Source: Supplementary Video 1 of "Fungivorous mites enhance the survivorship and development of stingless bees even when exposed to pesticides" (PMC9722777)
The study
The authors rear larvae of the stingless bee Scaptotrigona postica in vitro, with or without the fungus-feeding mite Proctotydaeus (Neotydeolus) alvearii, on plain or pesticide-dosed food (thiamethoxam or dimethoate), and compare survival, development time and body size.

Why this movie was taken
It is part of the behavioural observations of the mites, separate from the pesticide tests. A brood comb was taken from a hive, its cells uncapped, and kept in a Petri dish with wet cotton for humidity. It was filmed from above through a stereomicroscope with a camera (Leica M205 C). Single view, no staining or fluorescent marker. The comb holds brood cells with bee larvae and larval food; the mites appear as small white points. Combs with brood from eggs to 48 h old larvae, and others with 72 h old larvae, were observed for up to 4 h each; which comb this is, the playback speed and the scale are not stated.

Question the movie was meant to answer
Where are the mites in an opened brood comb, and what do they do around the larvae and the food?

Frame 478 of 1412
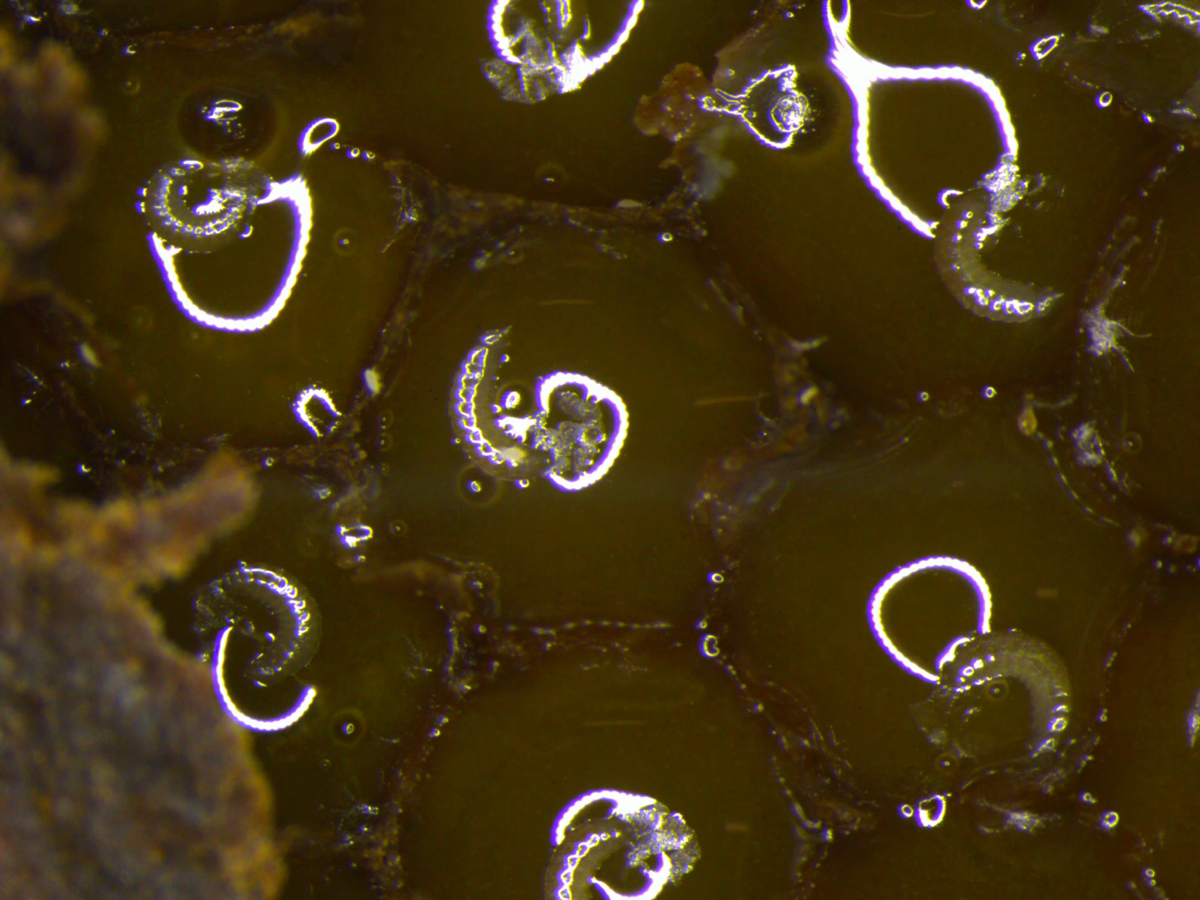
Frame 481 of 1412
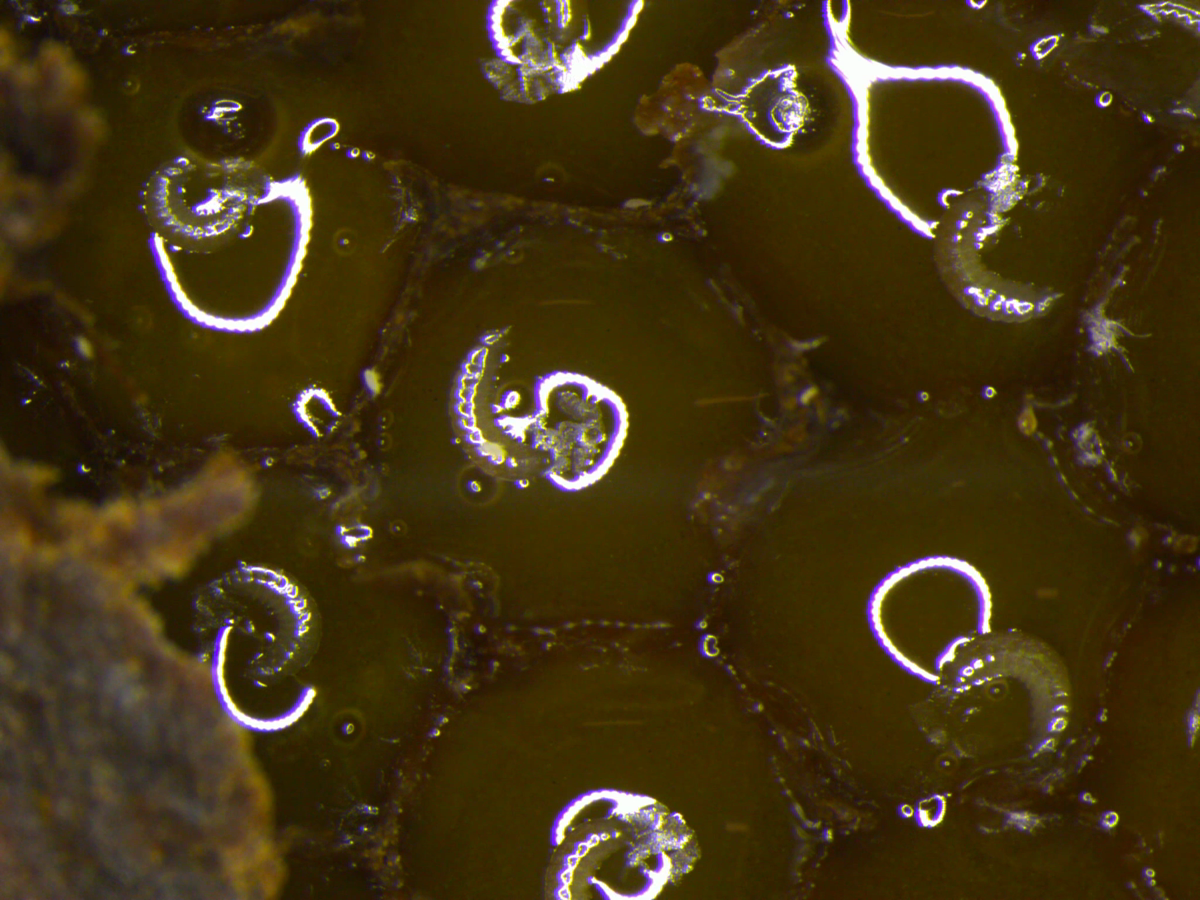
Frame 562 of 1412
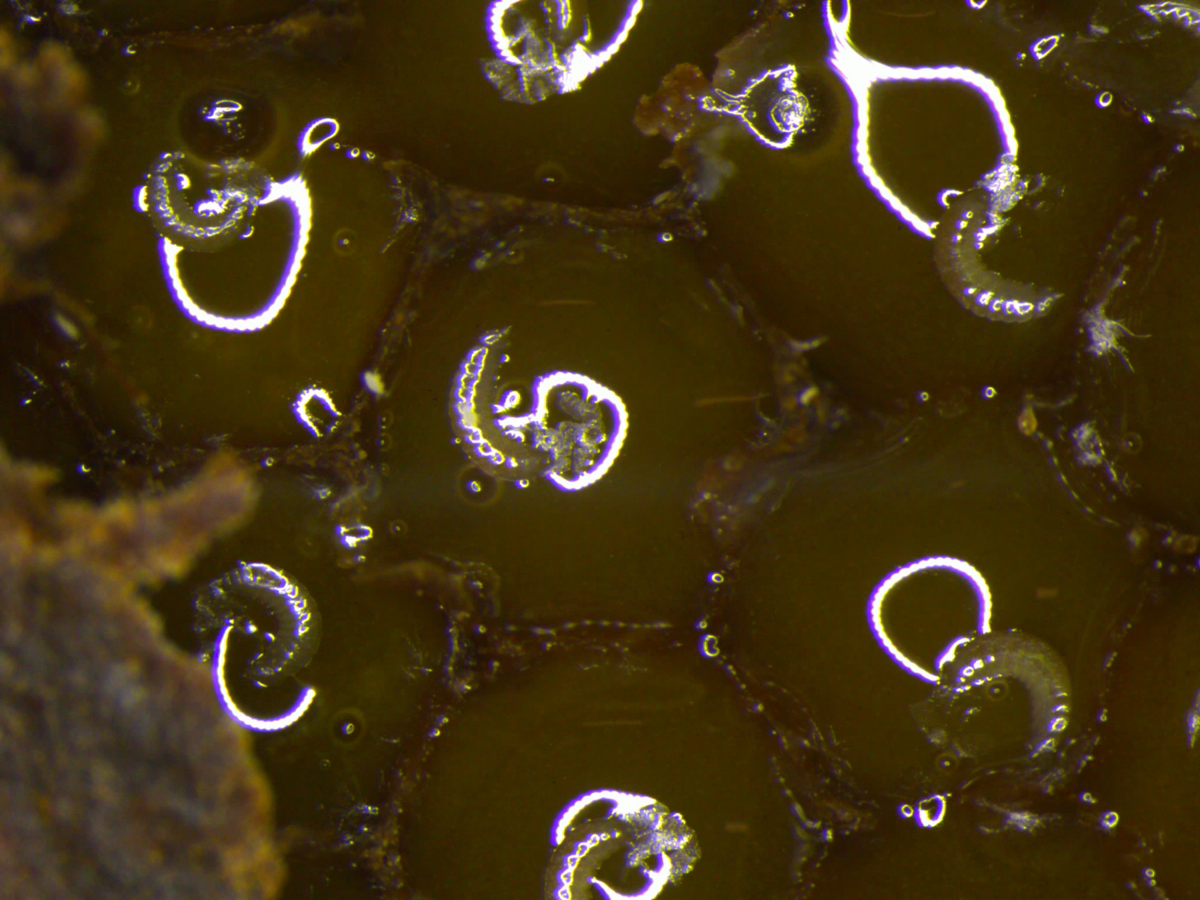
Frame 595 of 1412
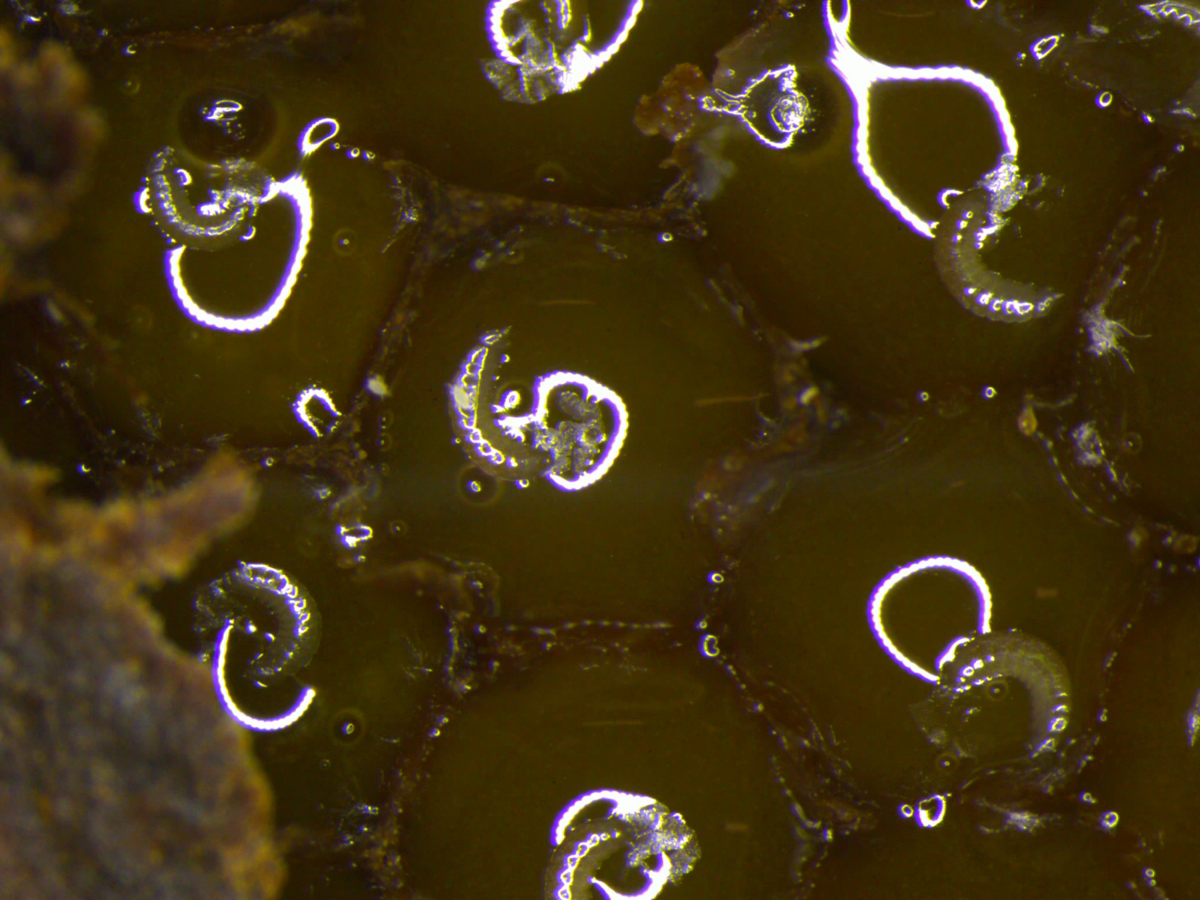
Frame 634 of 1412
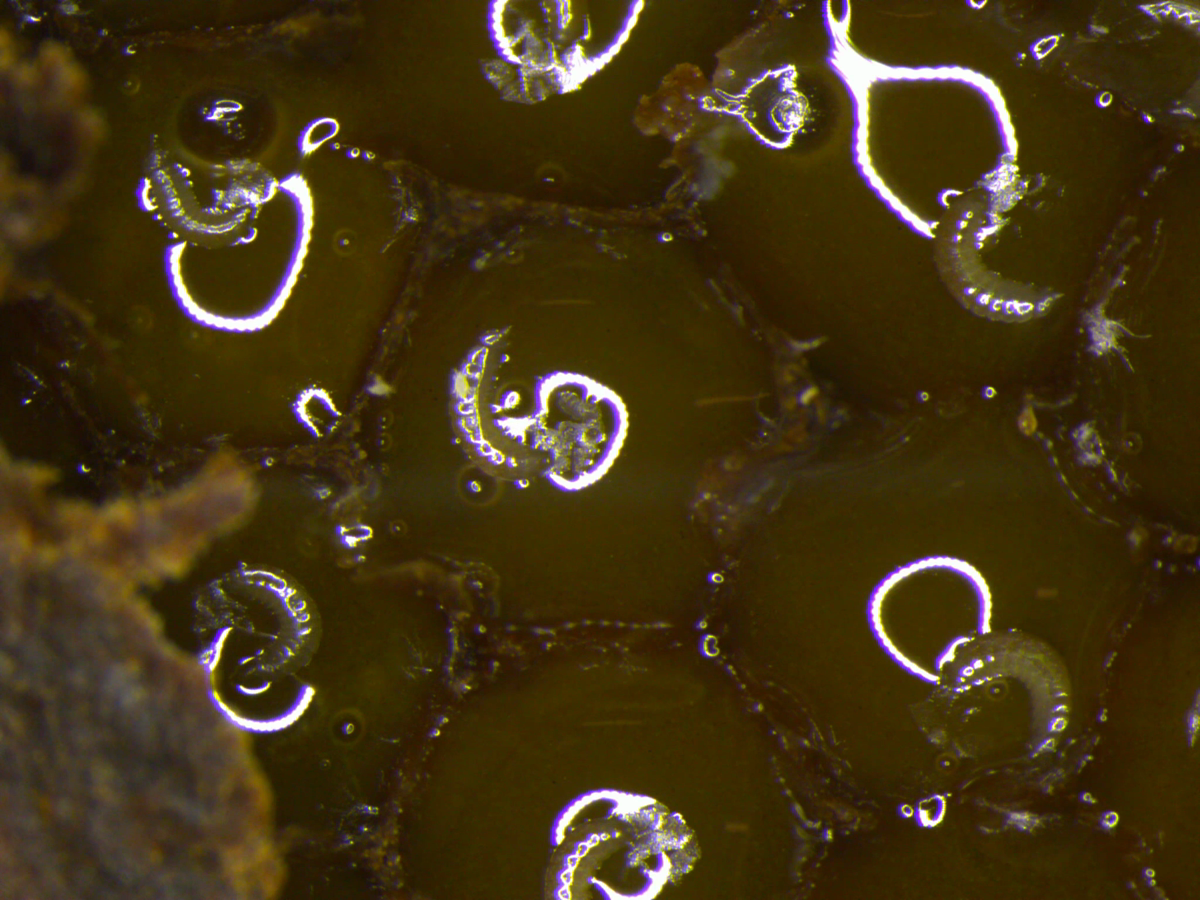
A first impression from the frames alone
One mite patrols almost the whole length of a living larva and returns by a different flank, with no visible recoil or wound. The mite leaves the debris, mounts the debris-side end (478) and walks along the segment row (481-562). It stops on the outer flank (595-642), reaches the far tip (723-1043), returns along the inner side (1084-1351) and recrosses the segment row near its start (1405). It stays on or against this larva for about two thirds of the movie, and its outward and return routes cover different sides. A parasite feeding on the larva would be expected to settle at one site. A two-sided circuit looks more like gleaning or inspecting a surface film. For a fungus feeder this could be cuticle cleaning, but grazing itself is not seen. The larva's posture holds throughout, so it either does not sense such a light touch or does not treat it as a threat.

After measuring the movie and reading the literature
A mite walks around a bee larva
One fungus-feeding mite walks the length of one stingless bee larva and back along its other side, with long stops; the larva shows slow contractions that were at least as strong before the mite climbed on, so no response to the mite can be detected.

What matters most for the claim cannot be tested in this movie. The mite's mouthparts are not resolved, so grazing, cleaning and wounding are all unseen. About 92 distinct exposures underlie 1412 frames, so quick flinches would be lost.

What is seen is one mite on one larva. It first works over crumpled debris at one end, then walks along the larva's row of shiny segments, swings to the outer flank, reaches the far tip and comes back along the inner side. It is on or against the larva in 62 of 92 exposures. The visit is uneven: 23 of those 62 lie within one mite length of the tip and 31 within 35 px. On the way back it lies along the line where body meets food, against droplets, and whether it stands on cuticle or food film there cannot be told.

The larva is not still. Its segments contract in four episodes. The strongest comes before mounting, with the mite 60 px away. Activity outside the mite's footprint averages 4.97 before and 4.07 during the visit (circular-shift p = 0.69). Against this, two of the four episodes begin close to the mite, so touch as an occasional trigger is not excluded. Two neighbours with no mite seen on them also contract or swing. No response is detectable; tolerance is not shown.

The simplest account is ordinary foraging or exploration. The mite's centre stays within 4.3 px of the larva-debris-meniscus outline in 92 of 92 exposures, but that outline is generous and fills about half of the central-cell window, so the test is weak. More telling, two of three clearly visible wall mites also turn back along another line, one on the opposite side of its wall; the third mostly walks one way, with a faint reversal. A two-sided return is therefore not evidence of cleaning a larva. Nor does moving on exclude a parasite, since Tropilaelaps leaves several wounds on one honey bee larva.

The source paper already reports these mites walking on developing larvae and food, seemingly feeding on fungus, and calls it consistent with a cleaning task, citing this video. Its Fig. 1 and caption show no route or larval response, and Fig. 2 shows better control survival with mites. Left as new are one track, one long stay near the tip and an inconclusive motion comparison. More visits, filmed closer at a true frame rate, would be needed to show grazing or tolerance.

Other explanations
1. Cuticle gleaning or cleaning (about 15%). For: both flanks visited, fungivore. Against: no contact, film or before/after change visible; wall mites also return on another line; uneven coverage (31 of 62 exposures near the tip).
2. Feeding at larval food or droplets on the body/food edge (about 25-30%, compatible with the main account). For: position at 1105-1351; the paper says the mites feed on larval food. Against: mouthparts not seen.
3. Parasitic feeding (under 5%). For: long stay near one end. Against: it keeps shifting; larvae reared with mites survived better in the paper's control assay (Fig. 2). The first reader's 'a parasite would settle at one site' is weak: Tropilaelaps leaves several wounds per honey bee larva (PMC6737106).
4. Mite touch triggers contractions (about 15%). For: 2 of 4 episode onsets near the mite. Against: the strongest episode precedes mounting, one other starts with the mite at the opposite end, p = 0.69, and the lower-left and upper-left larvae move with no mite seen on them.
5. Drift, splice or tracking artefact (under 2%): the mite is directly visible.

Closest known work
Nearest, opened: PMC9722777, the source paper. Same: mites walk on larvae and food, cleaning-like. Left as new: one individual's track, its long stay near one end, and a within-movie comparison of larval motion before and during the visit (inconclusive).
PMC6737106 (opened by keyword): Tropilaelaps on honey bee larvae, several wounds per larva. Same: mite on bee larva. Differs: a parasite, another bee.
PMC13299999 (opened by keyword): stingless bee pest review, no match for Proctotydaeus, Neotydeolus, fungivorous, tydeid or mutualis.
Not opened: Flechtmann and Camargo (N. therapeutikos in S. postica cells, lower larval mortality) and the Megalopta cleaning mutualism, known only as cited in PMC9722777 and not found in searches 18 and 20. PMC5773678 (listing only): Scaptotrigona depilis larvae need a brood-cell fungus.

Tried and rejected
- Whole-box activity as larval response: includes the mite; replaced by a mite-masked axis profile.
- Each file frame as a time sample: only about 92 distinct exposures.
- Shared vibration causing contractions: central and lower-left larvae both move at about 100 and 610, which leaves some doubt, but the lower-left also moves at 1012-1051 without a matching central episode, and the static wall box passes threshold only at the frame-787 shift.
- Mite-triggered contraction: not supported, not excluded (p = 0.69; 2 of 4 onsets near the mite).
- Lower-left and upper-left larvae as controls: no mite seen in 16 sampled frames each; a hidden mite is possible.
- A fourth 'far left' trail: low contrast, not checked by eye, not counted.
- My first-draft wording 'never crosses open food' and '22 of 92 within 35 px': replaced after a check.

